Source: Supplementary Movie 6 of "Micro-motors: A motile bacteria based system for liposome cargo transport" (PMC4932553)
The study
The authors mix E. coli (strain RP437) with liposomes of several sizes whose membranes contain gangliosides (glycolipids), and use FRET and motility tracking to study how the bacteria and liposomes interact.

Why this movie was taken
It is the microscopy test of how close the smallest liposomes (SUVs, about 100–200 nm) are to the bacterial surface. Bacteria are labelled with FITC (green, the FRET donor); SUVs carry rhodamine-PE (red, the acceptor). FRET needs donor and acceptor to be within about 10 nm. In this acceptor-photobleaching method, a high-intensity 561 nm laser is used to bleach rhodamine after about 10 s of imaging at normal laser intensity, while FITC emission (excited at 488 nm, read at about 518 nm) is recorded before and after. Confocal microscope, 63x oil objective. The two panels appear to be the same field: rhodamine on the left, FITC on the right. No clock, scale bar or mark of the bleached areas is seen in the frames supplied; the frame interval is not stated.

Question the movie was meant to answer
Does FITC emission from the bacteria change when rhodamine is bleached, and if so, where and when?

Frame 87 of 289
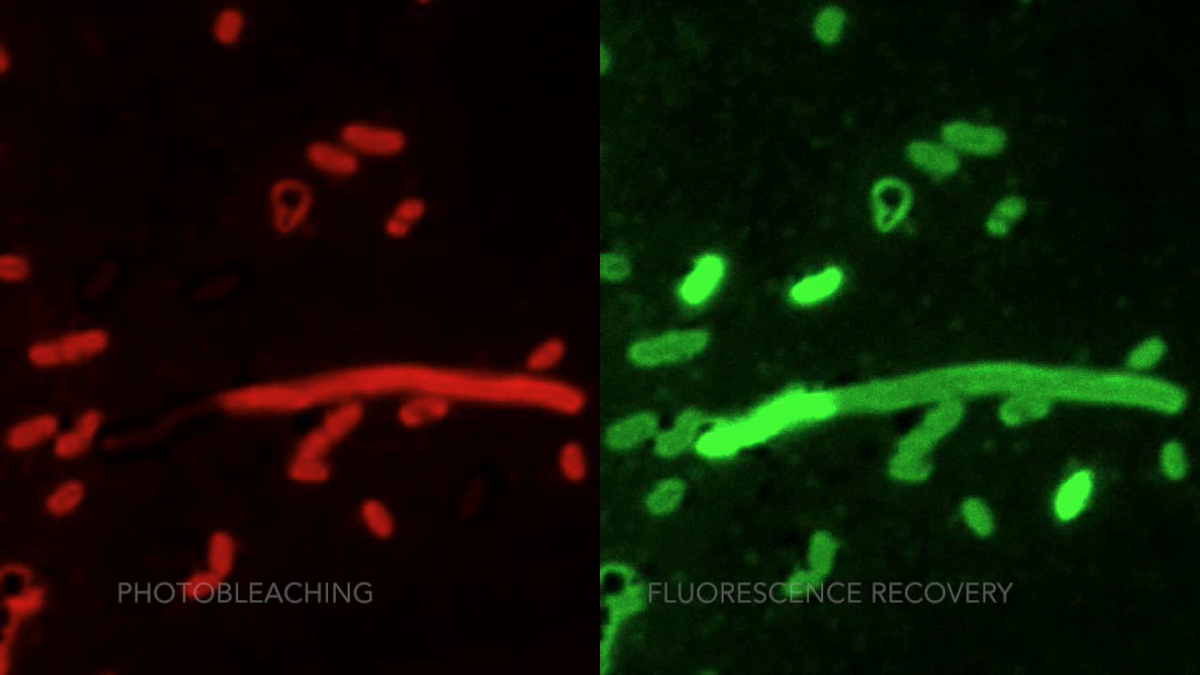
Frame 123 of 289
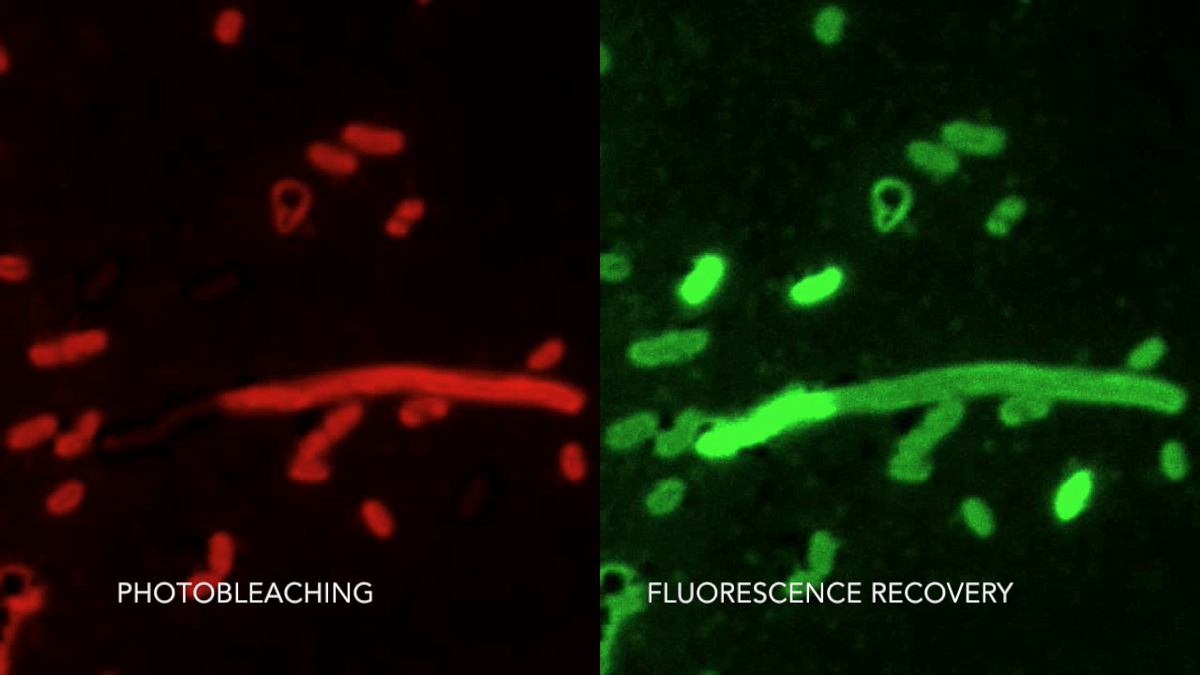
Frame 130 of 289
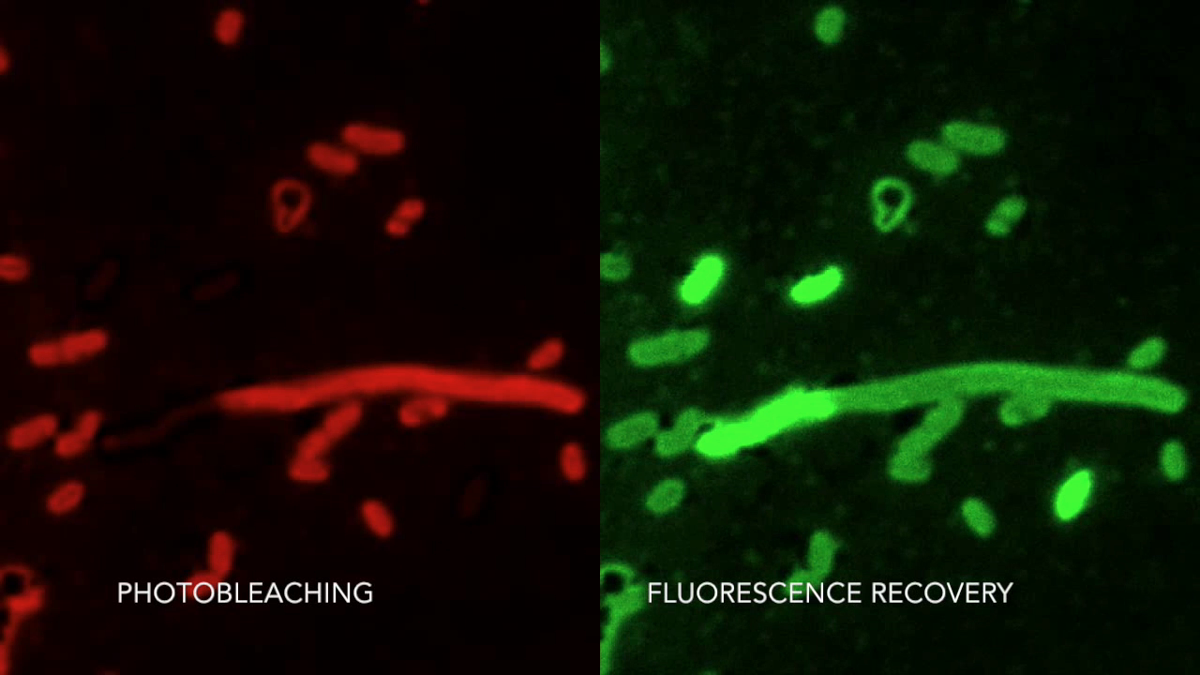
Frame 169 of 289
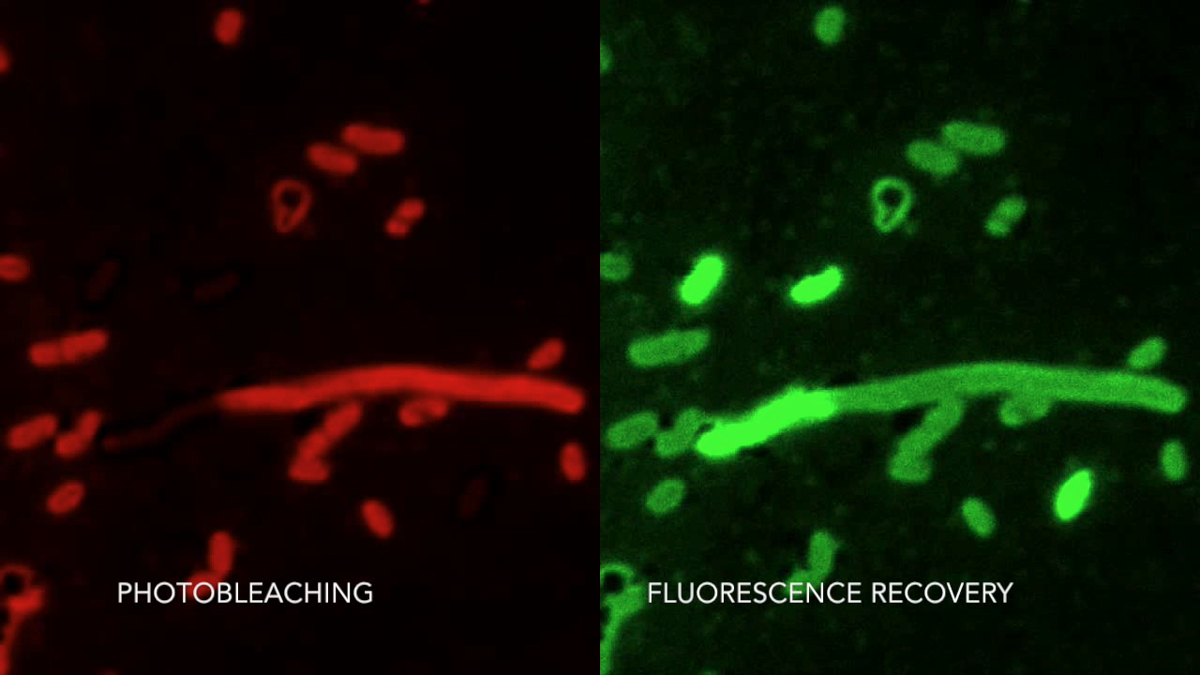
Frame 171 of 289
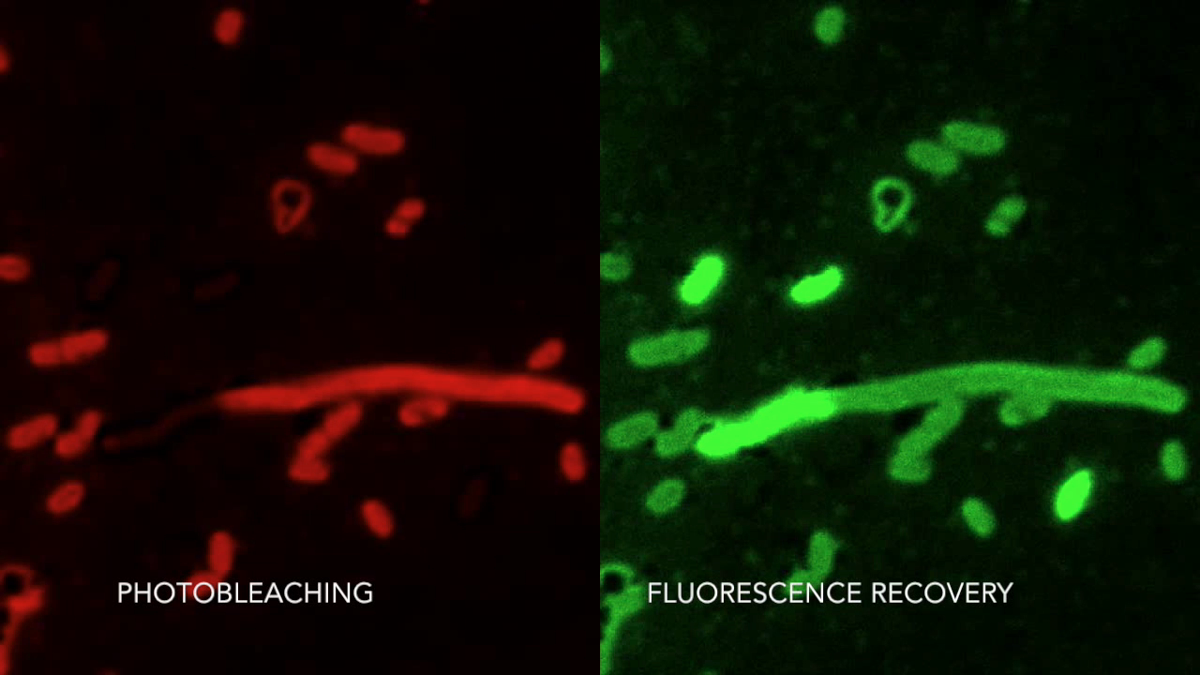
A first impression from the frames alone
SUV lipid does not detectably mix along one continuous cell envelope. Frames: the border is about half a rod's width across in the first post-bleach exposure and keeps its place and width in both dyes through five exposures, so little mixing is seen during the bleaching step or afterwards. Established: a freely mobile lipid in a fluid bilayer would blur such a border within seconds. Inference: rhodamine-PE is held in separate bound vesicles or hemifused patches, or sits in the poorly mixing outer leaflet. This pulls against free lipid merging, while the large FITC release pulls against a few round vesicles; flattened, discrete patches or an immobile transferred lipid would satisfy both. With no clock, slow mixing cannot be excluded.

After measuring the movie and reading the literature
Liposome dye stays put along one bacterium
In one long E. coli cell coated with dye-labelled liposomes and bleached at one end, the edge between dark and bright dye did not measurably spread over about 8 seconds, so most of this dye was not flowing along the cell as lipid does in an ordinary fluid membrane.

Limits first: this is one filament in one movie (1 of 1), followed for five exposures, and no test of mechanism can be run on it.

The filament was bleached over only its left quarter, which makes an accidental FRAP test. If rhodamine-lipid flowed along the cell, the edge should blur, the bright side should fade near it, and the dark end should refill from that side.

The red edge stays within about 1 px of its place, and sigma stays at 10.5–11.4 px without trend. Diffusion added to the same profiles is recovered down to about 0.005 µm²/s. The bright side is not depleted near the edge (0.994–1.002). The dark end rises by 0.015, against 0.012–0.013 in three wholly bleached rods, and the excess lies away from the border. Fits of a mobile share are small but all positive: 2.2% at D=1, 4.9% at 0.1, 17±14% at 0.01 µm²/s. So a minor mobile share remains possible.

The paper supplies the clock that the first reader lacked: Fig. 2F has exposures about 1.95 s apart, and its example cell resembles a rod here. The series then lasts about 8 s and gives D below about 0.003 µm²/s at an assumed pixel size. A lipid dye in the E. coli inner membrane moves at 0.6–2.7 µm²/s.

Two parts of the observation need correction. The red edge is about one rod wide, not half. The green edge cannot be used, because core pixels in the bleached stretch are all clipped.

The interpretation is partly supported. Bound or flattened, separate vesicles fit. But immobility does not argue strongly against lipid entering the outer membrane, since that surface is nearly frozen itself: LPS mobile fraction ~0.09, no LPS or OmpF recovery in 2 min, no OmpA recovery in 15 min in filaments. The no-glycolipid control behind receptor binding is also weak as plotted. Light damage or altered cells remain untested.

The paper does not discuss the filament or lipid mobility in passages read, though Fig. 2F plots flat rhodamine in a wholly bleached rod. The nearest work is OmpA FRAP in filaments (PMC3637615); what is new is only that the added lipid behaves likewise. No report of this was found. A minutes-long stripe bleach on many filaments, with a fluid-dye control and an EDTA-loosened control, would decide.

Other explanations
1. Lipid inserted in the outer membrane but held there, about 32%. For: labelled LPS has median mobile fraction 0.09; LPS and OmpF show no FRAP recovery in 2 min; high transfer efficiency, smooth coating. Against: no lipid-mixing evidence here. The movie cannot separate this from the best explanation, so 'pulls against free lipid merging' holds only for merging into a fluid layer.

2. Most dye free in a fluid bilayer (inner membrane or continuous fluid coat), below 4%. Against: all-mobile simulation predicts a near/far ratio of 0.71 (D=0.5) or 0.89 (D=0.1); seen 0.994. A mobile minority of a few per cent is not excluded.

3. Septum or cell chain exactly at the border, about 3%. Against: no dip in width or brightness.

4. Light damage cross-linking lipid, or cells altered by FITC labelling at pH 9.2 for 4 h, about 8%. Untested; no low-dose control.

5. Display artefact, about 3% for red: exposures differ and added blur is recovered. It is the explanation for the green border width (clipping).

6. Series under about 1 s: unlikely given Fig. 2F.

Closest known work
Nearest: PMC3637615 (opened): FRAP on E. coli filaments; OmpA-mCherry shows no recovery in 15 min. Same geometry and outcome; differs as a protein, not added lipid.
PMC13043748 (opened): LPS mobile fraction ~0.09; native glycolipid.
PMC11912417 (opened): LPS and OmpF do not recover in 2 min.
PMC13596451 (opened; preprint): LPS FRAP; phospholipid in the outer leaflet raises fluidity.
PMC4276291 (opened): opposite case, inner-membrane lipid dye at 0.6–2.7 µm²/s.
PMC10755748 (opened): cationic rhodamine-PE liposomes merge with the E. coli outer membrane; Rh-PE spreads in a supported E. coli lipid bilayer. No lateral FRAP on cells in passages read.
Left as new: the same immobility for lipid from ganglioside liposomes, in one filament. No paper found measuring this.

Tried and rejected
Green border width as a second measure: clipped. Septum: no constriction. Lateral refilling: filament rise +0.015 against +0.012 to +0.013 in 3 rods, with the excess far from the border. Held image: exposures differ. Near-border depletion: absent. Mobile share: small positive fits kept as a limit, not as evidence of motion. Movie 2 for discrete spots: too small and noisy. Pixel scale is assumed from rod width, not read from a scale bar; a 20% error shifts D limits by about 40%.

